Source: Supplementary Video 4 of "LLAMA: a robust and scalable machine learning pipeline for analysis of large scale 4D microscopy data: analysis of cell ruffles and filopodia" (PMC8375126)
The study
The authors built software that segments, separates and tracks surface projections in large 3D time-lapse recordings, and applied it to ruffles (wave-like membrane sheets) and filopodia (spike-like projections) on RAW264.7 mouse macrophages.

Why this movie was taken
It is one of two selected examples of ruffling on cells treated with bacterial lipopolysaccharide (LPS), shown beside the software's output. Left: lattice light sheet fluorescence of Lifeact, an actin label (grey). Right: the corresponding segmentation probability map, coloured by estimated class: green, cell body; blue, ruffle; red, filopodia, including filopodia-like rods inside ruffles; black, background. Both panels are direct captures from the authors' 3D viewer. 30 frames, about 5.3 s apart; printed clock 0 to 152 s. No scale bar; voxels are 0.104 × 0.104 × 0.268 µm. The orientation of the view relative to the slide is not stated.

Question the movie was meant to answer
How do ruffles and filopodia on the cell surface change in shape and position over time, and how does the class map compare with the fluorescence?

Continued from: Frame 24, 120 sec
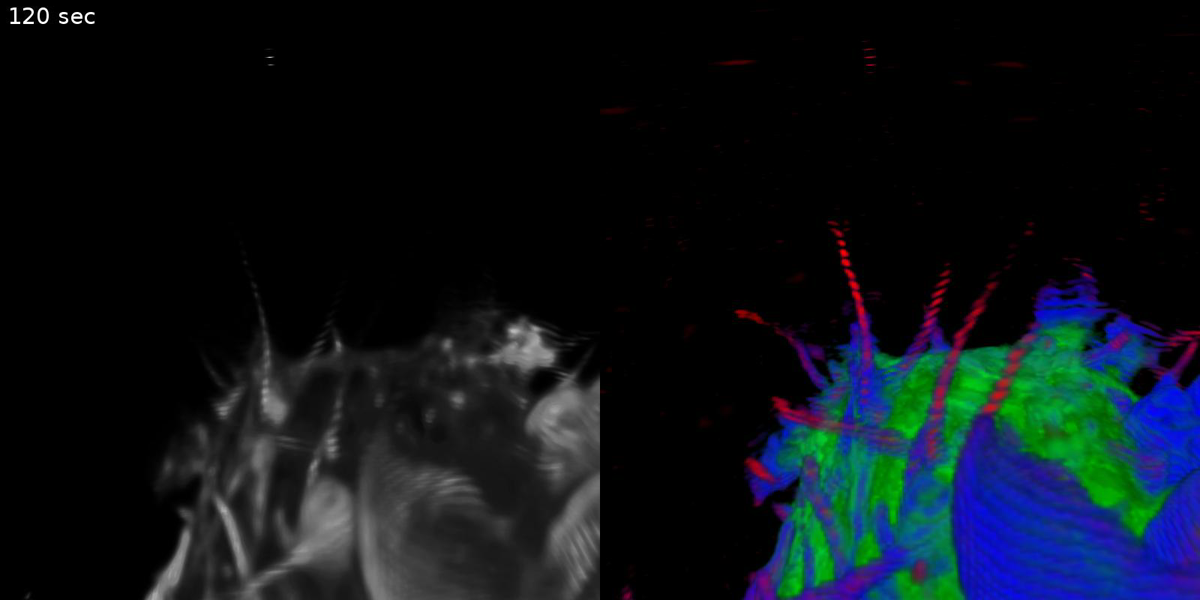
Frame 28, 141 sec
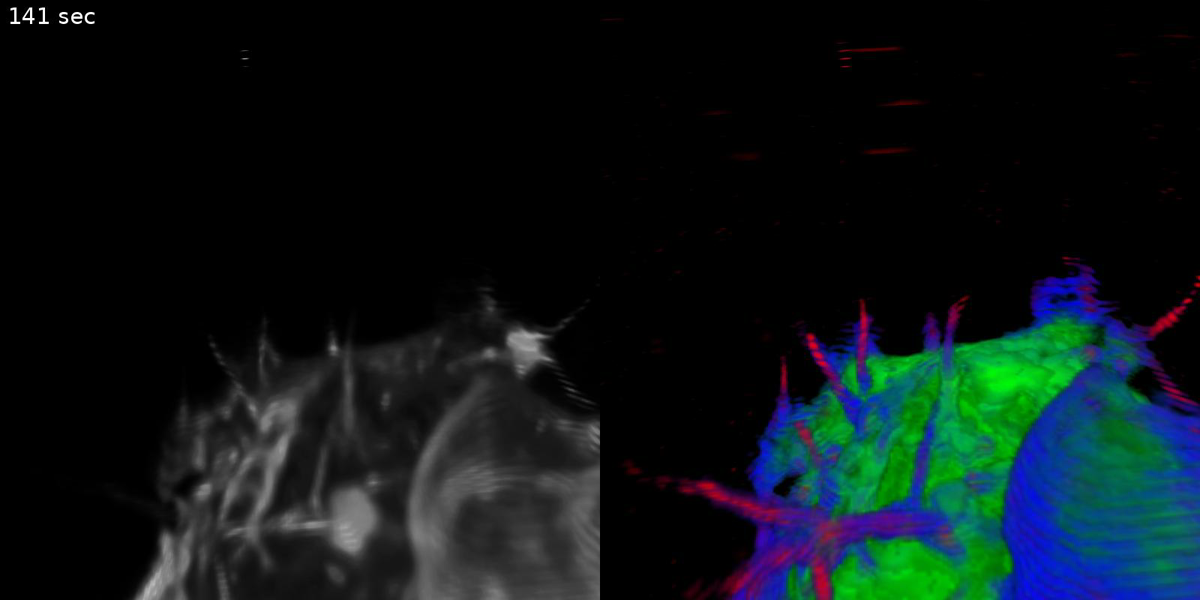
The macrophage is spreading its newest ruffle toward the far side and then carrying it off the old base. By 126 s the sheet's free edge crosses exposed cell body to overlap the far-side ruffle, which is lost behind or within it by 136 s. From 131 s its near edge draws away from the bulb while its apex climbs, so, as with the first large sheet, tilting probably adds to growth. A Lifeact-rich rim borders a dim face, cup-like in projection, but neither fusion nor closure is shown. The map's apex rod shortens as the sheet advances and is gone by 136 s, so it gives little support for a lasting tent-pole.

The old base shrinks to a compact, solid Lifeact-bright knob with no visible lumen. Its rib swings back outward, reversing its earlier sweep, which argues against one steady cortical flow. The map's long outer extension is bent and very faint in Lifeact, so it may be a second, aligned filopodium.

The tall upright filopodium disappears by 126 s, while the opposite-leaning rod stands up and shortens in view.

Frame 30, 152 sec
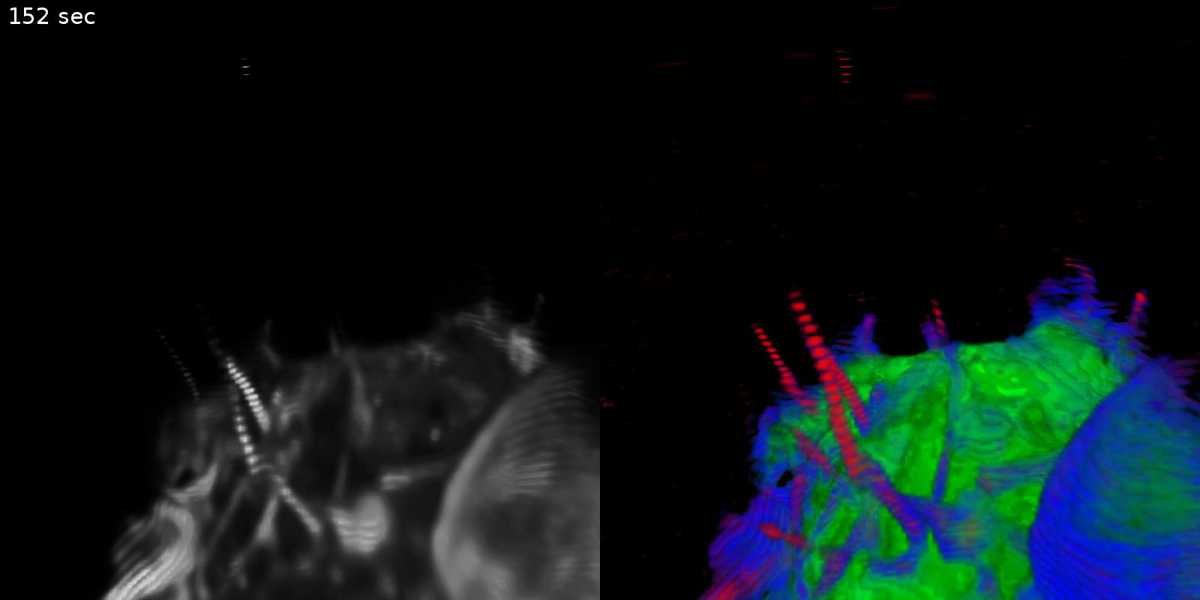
The macrophage swings its old rib steeply upward while new folding builds at the lower margin. The rib rises slightly by 147 s, then sharply by 152 s, when its inner half leans about 40° from upright and its outer part stands within 20°. In Lifeact its inner end now stops just short of the compact base, though the map bridges the gap, so continued attachment is probable rather than shown. Its outer extension rises with it, keeps a kink and becomes distinct in Lifeact near the bend. That makes a connected, bent filopodium more credible than I suggested at 141 s, though two joined bundles remain possible. A neighbouring filopodium also brightens, from added actin or a change in orientation.

The newest ruffle keeps drawing away from the base, exposing cell body, but its apex now moves sideways rather than climbing, so sweeping outweighs growth here. Its cup-like face never visibly closes. The far-side actin node dims as its filopodium swings up, then shortens in view.

At the lower margin, rods give way to a broader, Lifeact-rich fold, and the map shifts from filopodia to mostly ruffle. Ruffling thus relocates across the cell within minutes, and the map follows bright structures better than faint ones.

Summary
LPS-activated macrophages continually rebuild their actin-rich surface. In macrophages generally, Rac and Arp2/3 drive branched networks that raise ruffles, while bundled actin stiffens filopodia. Here, one large ruffle rises across the cell body at 0 s, sweeps toward its neighbour by 36 s and forms a cup-like hollow in projection. From 47 s it pleats into Lifeact-rich ridges, and by 57 s two ribs hold a membrane web between them, like a tent-pole ruffle. The web thins at 68 s and is nearly gone by 78 s, while the ribs remain bright. One rib then pivots on the shrinking base, turning about 125° in projection between 84 and 115 s, then swings back out and steeply up by 152 s. Meanwhile a low curved ridge seen from 47 s becomes a pointed fold by 63 s and a large ruffle by 120–141 s, and fresh folding builds at the lower margin by 152 s. Fast shape change therefore probably combines assembly, folding and tilting. No cup visibly closed, so fluid uptake was not shown.

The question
The movie answers this partly. It clearly shows ruffles rising, sweeping, pleating and collapsing within tens of seconds (0, 36, 68, 78 s), and filopodia pivoting and sometimes appearing or disappearing between frames (68, 99, 152 s). Growth is hard to separate from tilting in one projected view, and 5.3 s intervals leave some identities uncertain. The class map matches bright Lifeact structures well, especially the ribs at 57–84 s. It is less reliable where signal is faint or striped: thin ruffle membrane, including the web, is partly called cell body (36, 68, 152 s), and some filopodia calls at 36 s are uncertain. Two selected examples cannot establish overall accuracy.

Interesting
Ribs outlast their web (57–78 s). Bundles may be more stable than sheet-like actin, or the web may thin below detection; the cell body's Lifeact signal stays steady, so bleaching is an unlikely cause. I am fairly confident in the sequence, less so in the cause. Membrane and actin labels imaged together, with photobleaching of each, would test it.

The surviving rib sweeps at about 4° per second, then reverses, while a nearby rod leans the opposite way (84–152 s). This could mean local turning at each root rather than one shared cortical flow. In other cells, filopodia sweep as their actin core twists, and losing myosin V slows them, whereas myosin II inhibition reportedly does not (PMC8960877). I am moderately confident, because aligned filopodia can be confused. Faster imaging, 3D tracking of roots and tips, and myosin V depletion compared with myosin II inhibition would help.

A new ruffle expands as the old web is lost and its base shrinks to an actin-rich knob (about 57–141 s). The sites might compete for active Rac or actin, but coincidence is equally possible, so confidence is low. A Rac activity sensor imaged across many cells, plus local Rac photoactivation, could test whether promoting one ruffle suppresses another.

